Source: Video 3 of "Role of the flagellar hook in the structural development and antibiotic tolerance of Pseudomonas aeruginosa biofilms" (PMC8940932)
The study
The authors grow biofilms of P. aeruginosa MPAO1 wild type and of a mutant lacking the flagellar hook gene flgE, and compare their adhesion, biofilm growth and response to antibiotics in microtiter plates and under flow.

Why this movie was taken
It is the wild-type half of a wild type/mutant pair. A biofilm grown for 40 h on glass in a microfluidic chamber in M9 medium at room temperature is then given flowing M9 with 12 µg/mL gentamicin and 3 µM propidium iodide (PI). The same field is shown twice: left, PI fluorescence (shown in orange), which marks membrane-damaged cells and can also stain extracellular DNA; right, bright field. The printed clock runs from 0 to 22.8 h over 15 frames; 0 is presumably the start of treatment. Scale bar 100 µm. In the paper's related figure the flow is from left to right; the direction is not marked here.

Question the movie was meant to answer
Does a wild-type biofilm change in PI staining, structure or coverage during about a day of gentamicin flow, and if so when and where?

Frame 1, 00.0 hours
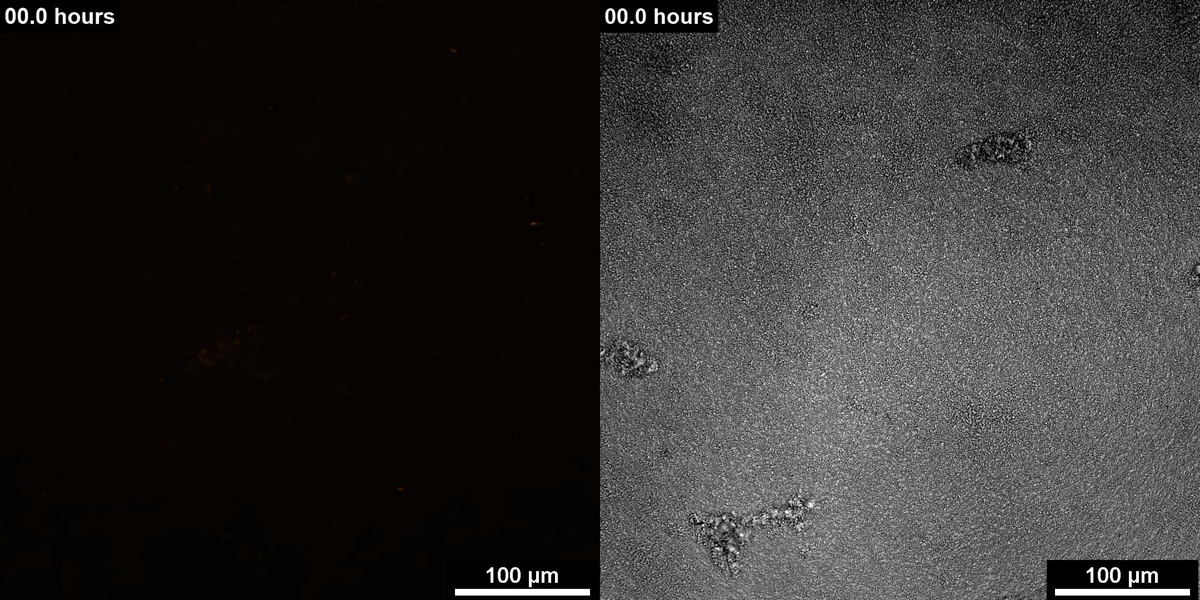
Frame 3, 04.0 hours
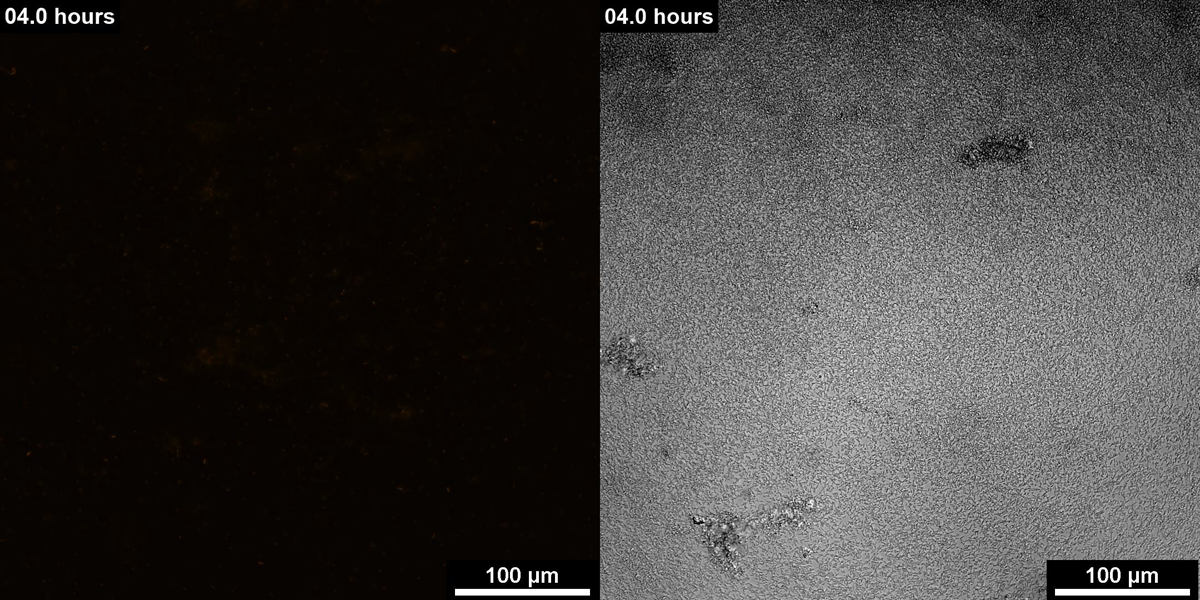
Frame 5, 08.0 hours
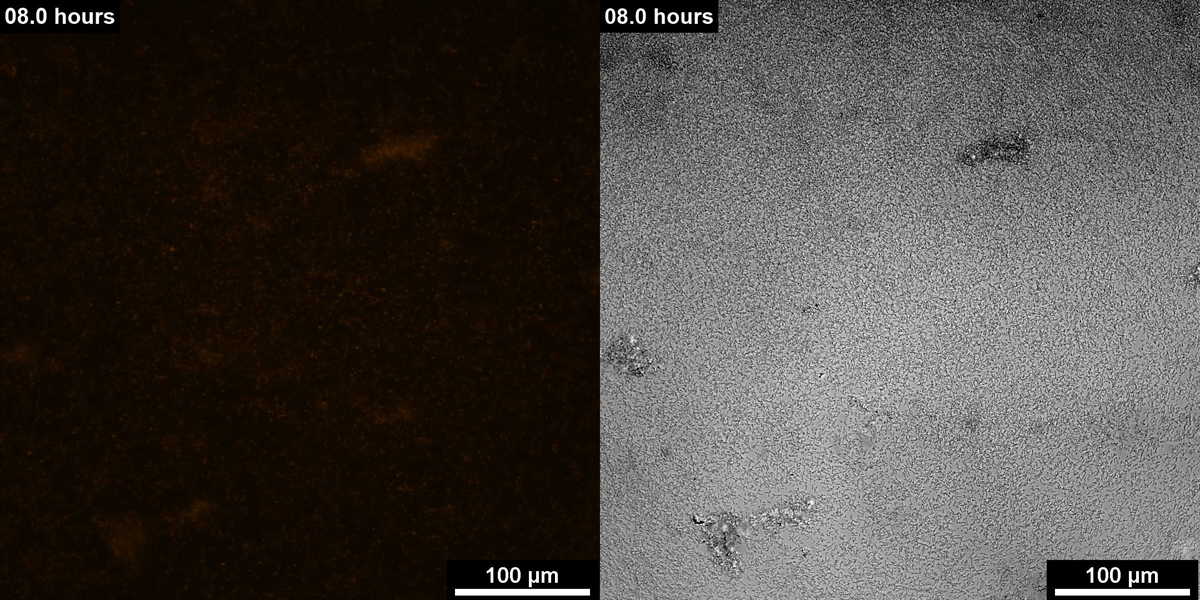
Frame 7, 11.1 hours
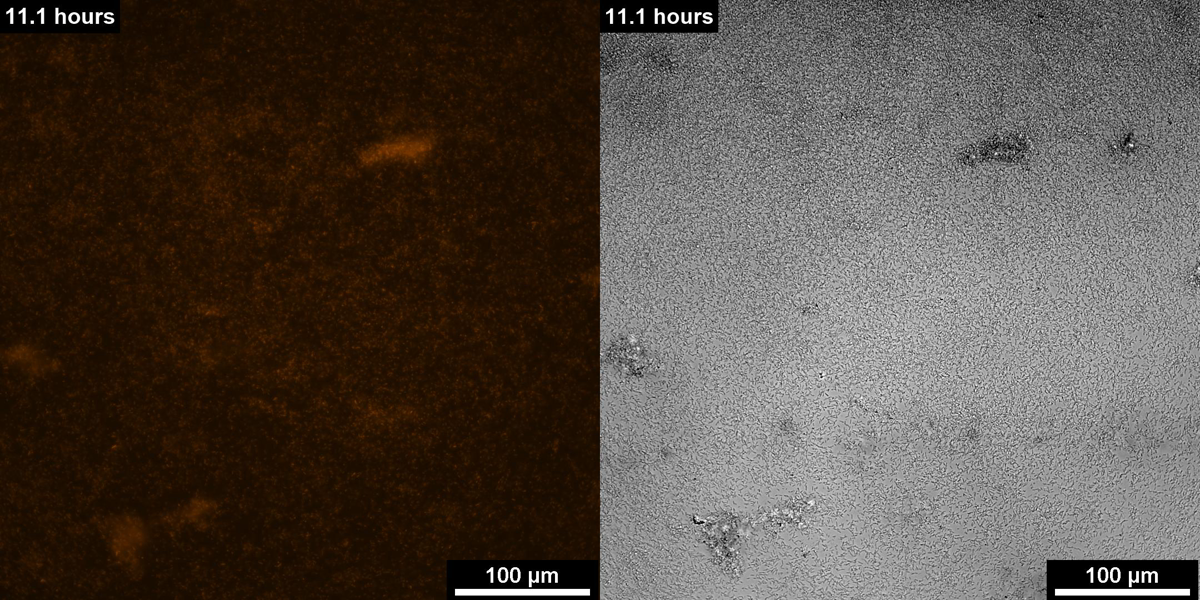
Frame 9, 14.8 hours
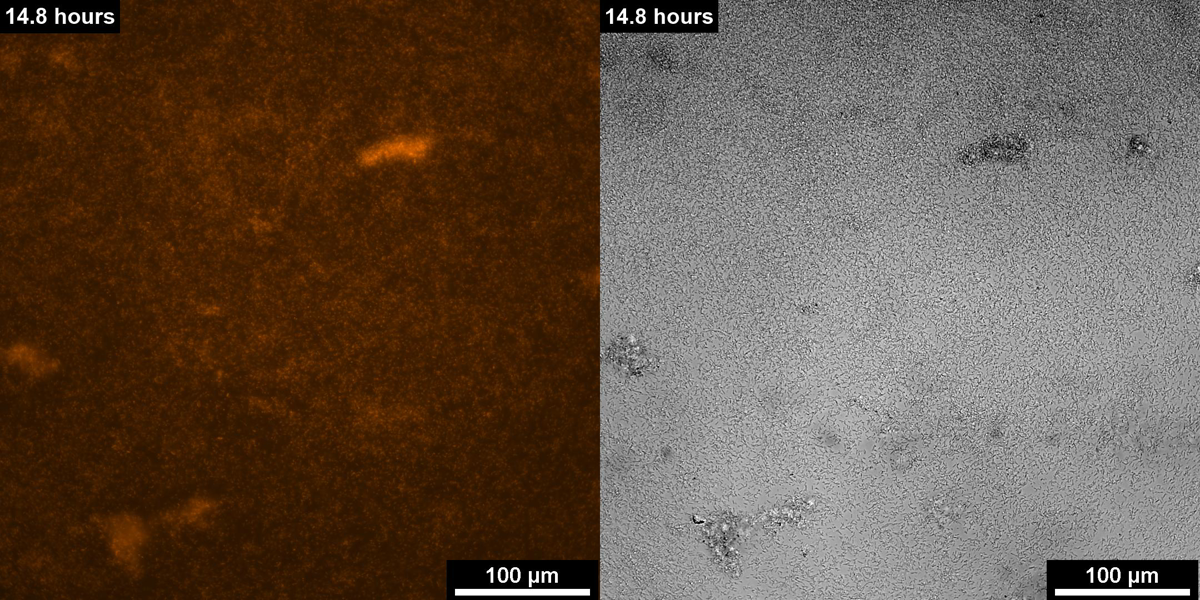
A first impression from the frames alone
The lawn loosens and stills hours before most cells become PI-permeable. Seen: between 0 and 8 h the tightly packed grain opens into separate rods, more light passes, and the rod pattern becomes steadier, while PI reaches only about a tenth of its final rise. Known: aminoglycosides block or corrupt protein synthesis before the envelope leaks. Inference: the first response to the drug is probably an end to growth, surface movement and replacement of lost cells, with membrane failure following later. An early dispersal response to drug or medium change, or loss of dye-negative cells before they could stain, would look similar. If real, PI alone dates the response several hours late and misses cells that leave intact.

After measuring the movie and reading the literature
Gentamicin thins the lawn before dye stains cells
In one field of wild-type biofilm under gentamicin flow, every patch measured lost cell layers before the dead-cell dye reached half its final level, and the remaining rods became steadier, but counting stained spots shortens the delay from about 11 hours to about 3 to 7.

Untested first. Nobody can tell from this movie whether growth or translation stopped, how single rods moved, or whether departing cells were intact: frames are 2 h apart and there is one treated wild-type field.

What is there. Transmitted light makes 75% of its rise by 8 h, when mean PI has made 9.8%. In 120 of 120 tiles clearing reaches half before PI does, at median 4.0 against 15.0 h. Close views show a carpet giving way to single rods, then to fewer rods; resolved rod area peaks at 8 h and halves by 22.8 h. Upper layers leave first, glass-bound rods later.

What weakens it. The mean exaggerates the PI delay. By spot count, 29% of the final number is present at 8 h and 71% at 11.1 h. Clearing still leads in 55 or 56 of 56 tiles, but by about 3 to 7 h according to the cut, not 11 h. Late growth of the mean is partly diffuse signal, and counts may saturate.

Stilling. Correlation over about 2 h rises from 0.07 to 0.51 by 8 h, against 0.04-0.06 in the untreated movie. Thinning could fake this, so I compared tiles at equal brightness: at 70-80% of final brightness it rises from 0.07 to 0.46 over 0-8 h. The remaining rods do become steadier; whether they stop moving or are just replaced less is open. The mutant cannot serve as a control for this, as its thick biofilm correlates well even without drug.

Controls. In Fig. 5 both halves received PI and the same medium; only the gentamicin half lightens by 7 h and the drug-free half is very dark at 24 h (by eye). Untreated movies darken; the treated mutant does not clear. Drug dependence is well supported for wild type; the mechanism is inferred. Drug-triggered dispersal remains possible. Fig. 7 shows fast drug penetration in wild type, so slow drug entry is an unlikely cause of the PI delay.

Standing. The authors report thinning and cell removal and cite this movie; Fig. 5 shows 7-h clearing but PI only at 24 h. Images of Figs S5-S7 could not be opened. Arrest and ion disturbance before sudden PI entry is published for E. coli with kanamycin. Left as new is the measured order and lag in a P. aeruginosa flow biofilm: expected, modest, and a caution about PI-only timing.

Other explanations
1. Medium or flow change: Fig. 5 drug-free half had the same switch and did not clear. About 0.05.
2. Lamp or focus drift: drift under 1 px; clearing half-time differs by tile row from 3.4 to 7.1 h; rods sharp from 4 h; treated mutant does not brighten. About 0.03 as main cause. A dedicated focus control on aggregates was not obtained (boxes partly misplaced).
3. Drug-triggered dispersal of live cells: same pixels, no effluent data; cannot be excluded; about 0.2.
4. Stilling is only thinning: correlation does rise with brightness, but at equal brightness it rises with time (0.07 to 0.46), and the drug-free lawn stays at 0.04-0.06 over 2 h. Whole cause about 0.15. Brightness is an imperfect stand-in for layer thickness, and slower turnover without any change in motility would give the same.
5. PI delay is dye loading or display: spots seem to switch on within about 2 h and plateau, against slow loading; but the mean keeps rising after spot counts level off, so a diffuse part (out-of-focus cells, extracellular DNA, display scaling) stretches the delay. Partial contribution about 0.7.
6. PI-negative rods lost from the glass layer: lost rods are not richer in PI than kept ones (0.6% against 3.0% above the cut at 8 h), but the lost group is about 3% of rods and position-biased. Undecided.

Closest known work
Nearest: PMC7406350 (opened in passages): E. coli under kanamycin stops growing, calcium transients from about 2 h precede appreciable PI uptake, PI often enters single cells in bursts, killing argued to precede pores. Same: early growth effect, later sudden PI. Differs: single E. coli cells, no biofilm, no cell loss.
PMC8544826 (opened in passages): P. aeruginosa CF27 flow biofilm; tobramycin alone raised release of dead cells, not of live cells, though live cells were the majority. Differs: end point, no timing against PI; it counts somewhat against loss of intact cells.
PMC12889053 (opened in passages): P. aeruginosa microfluidics, repeated darobactin B, ~40% coverage loss; inactive drug gave no loss under flow.
PMC7661213 (opened in passages): similar chamber, E. coli, colistin, PI within 80 min.
PMC8148219 (opened in passages): calcium change precedes PI with polymyxin B.
PMC6482146 (not opened; search abstract): PI misreads viability in biofilms.
Diaz-Pascual 2019: named in a search hit only, not available; a lead.
Left as new: the measured order and lag (clearing, stilling, then PI) in a gentamicin-treated P. aeruginosa flow biofilm.

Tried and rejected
Lamp drift, lateral drift, clipping, repeated frames. Thinning as the whole cause of stilling, by brightness matching. Aggregate boxes in a check were partly misplaced and are not used. The 'smooth background' fraction was too strict. Strain comparison of stilling rejected: the mutant correlates 0.34 over ~2 h without drug and starts at 0.45 under drug, so thick blurred biofilm carries its own fixed pattern. Lost-versus-kept rod PI test too weak. Supplementary figure images could not be opened.

